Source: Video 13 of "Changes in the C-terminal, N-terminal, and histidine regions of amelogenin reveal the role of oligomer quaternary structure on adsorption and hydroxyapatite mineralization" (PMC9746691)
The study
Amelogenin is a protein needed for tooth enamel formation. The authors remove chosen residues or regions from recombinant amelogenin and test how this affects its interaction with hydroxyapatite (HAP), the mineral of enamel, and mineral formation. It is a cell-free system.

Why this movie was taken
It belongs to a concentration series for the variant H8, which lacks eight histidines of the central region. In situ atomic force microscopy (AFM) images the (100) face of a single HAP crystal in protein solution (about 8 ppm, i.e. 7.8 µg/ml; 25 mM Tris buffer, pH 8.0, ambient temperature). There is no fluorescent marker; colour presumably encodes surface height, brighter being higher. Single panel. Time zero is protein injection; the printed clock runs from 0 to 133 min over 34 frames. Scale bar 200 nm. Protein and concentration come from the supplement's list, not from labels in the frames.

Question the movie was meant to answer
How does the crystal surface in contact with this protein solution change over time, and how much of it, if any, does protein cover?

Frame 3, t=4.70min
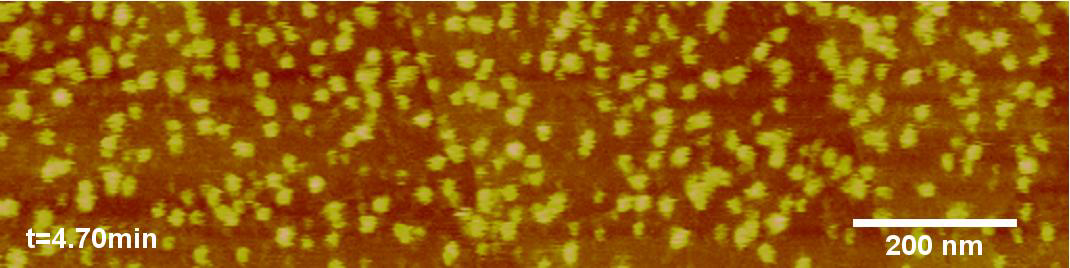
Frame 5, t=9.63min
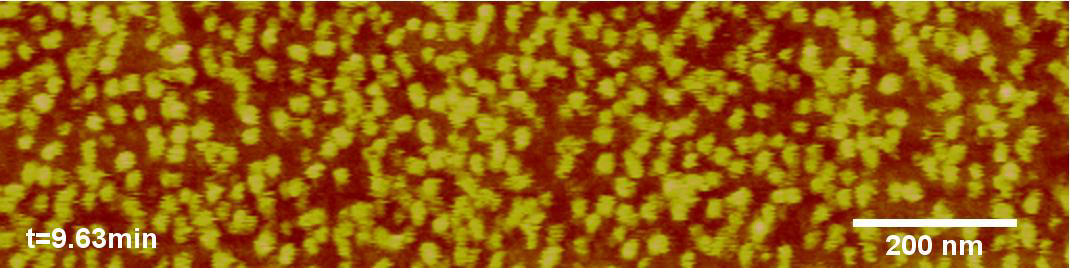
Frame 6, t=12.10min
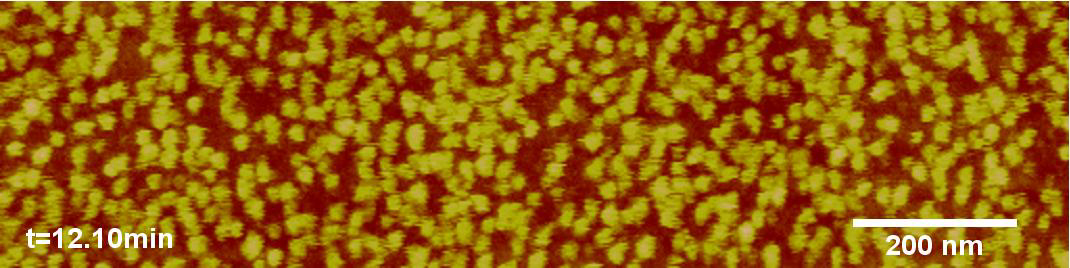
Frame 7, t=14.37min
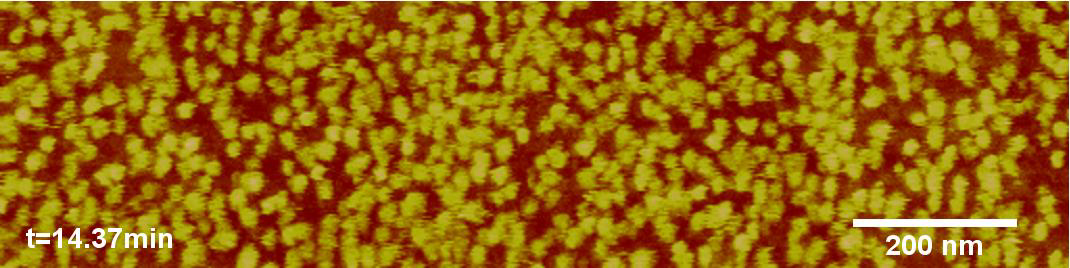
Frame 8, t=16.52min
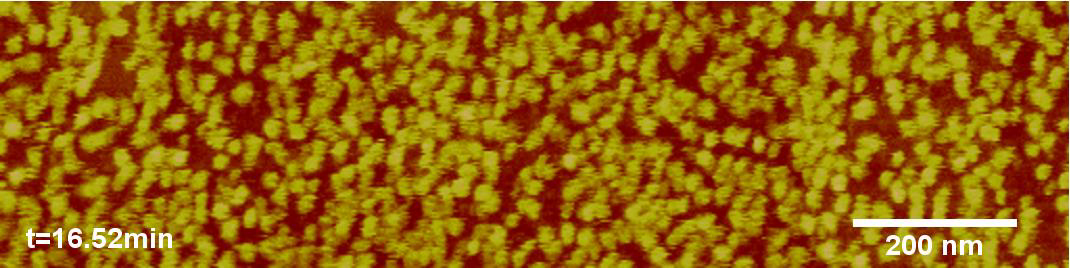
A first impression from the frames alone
The first, tallest H8 particles seem to become smaller and lower while they stay bound. Seen: a lone particle that can be followed from about 4.7 to 27 min is among the tallest and widest at 9.6-14 min (roughly 25 nm across by eye). By 22-27 min it looks ordinary in height and closer to 17-20 nm wide, although open mineral still lies beside it. Very tall early particles become rarer across the field over the same period. Known: amelogenin assemblies have been reported to disassemble or shed subunits on apatite and other surfaces. Inference: early oligomers may relax or shed units on the mineral, and these could supply the smaller particles that fill the gaps. The notes explain the narrowing by crowding, which fits poorly where the particle still borders bare mineral. Image levelling as coverage rises, a changing tip, or replacement by another particle could give the same appearance.

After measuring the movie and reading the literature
Early protein particles do not shrink selectively
In this movie the tallest early enamel-protein particles lose no more height than their neighbours: the whole protein layer appears slightly lower over about 15 minutes, for a reason the movie cannot settle, and nothing shows early particles shedding pieces.

What could not be tested comes first: tapping force, tip shape and raw heights are not in the movie, so why the protein layer appears to get lower is unknown. What can be tested is whether the first, tallest H8 oligomers lose height selectively, as shedding would require. They do not.

Colour was converted to height above neighbouring bare mineral. Between 12 and 27 min, 210 of 293 tracked particles fell, from 59.3 to 53.8 units on average (roughly 0.5 nm). So the reader's lowering is there. But ranked by each particle's mean over the whole track, so that neither end is favoured, the tallest fifth (59 particles) fell 6.0 units against 8.3, 7.9 and 6.8 in the three fifths below. In the 15.6 ppm H8 movie the tallest fifth (65 of 323) fell 7.3 against 9.3, 6.1 and 6.0. One variant of the test goes the other way: ranking by end heights, the main movie's top fifth fell 8.2 +/- 1.3 against 4.6 +/- 1.1 in the next. A small extra loss is therefore not excluded.

The singled-out particle (one) stays at 67-80 units until 24.65 min, when it reads 78, above the field's 97th percentile; its width scatters at 19-26 nm. It falls only from 27 min, when neighbours merge with it. The first particles of all, at 0-2 min, are the lowest in the movie.

Two predictions of the proposed mechanism failed. Particles losing height had no more new neighbours (324 particles, 51 new sites, r +0.04), although weak shedding would escape this test. Newcomers were lower than residents, not taller (for example 70 v 186 particles, 55.3 v 60.8 units), with the caveat that they sit in tight gaps.

Imaging drift is the likelier cause of the shared fall, by inference. All 312 tracked particles in one H8 movie, and all 61 in this one, grew together between two frames, which fits a change of force or tip, and the setpoint was tuned in situ. Against it, the fall occurs in three histidine-deleted movies and not in the single SEKR and rpM179 movies, and simulated crowding does not produce it. A real collective lowering is possible.

The source paper plots no first-layer height over time. The nearest opened paper on the measurement problem is PMC4570326; the closest by title, PMC4917396, could not be read.

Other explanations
1. TALL EARLY OLIGOMERS SHED UNITS INTO GAPS (about 4%). Against: no excess fall of the top fifth; among 324 particles and 51 new sites, height loss is unrelated to new neighbours (partial r +0.04, P 0.75; 0.25 v 0.24 new neighbours for tall ones). A random-number power model (not seeded images) gives 97-100% power for an 8-unit loss in half or all cases, 31% for 5 units in a quarter. Weak or rare shedding is not excluded.
2. FLATTENING WITH TIME SINCE LANDING (about 8%). Predicts newcomers taller than residents; they are lower: 55.3 v 60.8 (70 v 186 particles), 53.3 v 59.2 (55 v 176), 51.9 v 56.9 (68 v 151); Video 5 52.5 v 57.9 (60 v 224). Widths do not broaden. Caveat: newcomers lie in tight gaps, and new sites rise with time since empty, so this test is biased against the rival.
3. REAL COLLECTIVE LOWERING OF HISTIDINE-LACKING LAYERS (about 15%). For: H8 (2 movies) and H2 (1) fall, SEKR (1) stays 55-57 units, rpM179 (1) rises. Against: force unrecorded; H2 coverage above 80% hides the floor.
4. CROWDING HIDES THE FLOOR. A simulated layer of constant height is flat at 53-56 units for 100-800 particles and SEKR is flat to 707 peaks. Not enough alone to 30 min; may add in the densest frames (rest of the probability, with mixtures).

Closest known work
PMC9746691 (source, opened): same system; proposes nanosphere disassembly and/or oligomers present in solution as the origin of adsorbates, and shows second-layer H8 growing; no bound first-layer particle is followed. PMC4570326 (opened): tapping-mode protein heights in liquid about 25% low compared with other modes; same kind of height error, different samples. PMC9850436 (opened): nanospheres in equilibrium with smaller oligomers, in solution only. PMC4917396 (disassembly kinetics of amelogenin on HAP (100), closest by title): not in the open collection, unread, so whether it reports such shrinkage is unknown. Left as new: only a field-wide apparent lowering with cause unknown. Searches: checks.

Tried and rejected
Peak-to-peak linking left only 10-14 long chains; replaced by local-correlation tracking. Step height as a fine force or tip control failed once protein covered it. Crowding simulated and not sufficient. First run of the shedding test gave no output; rerun. My earlier 'symmetric regression' argument from forward and reverse selection was too strong for Video 5; replaced by symmetric ranking. The 'artefact' label was withdrawn because the imaging cause is inferred, not tested.

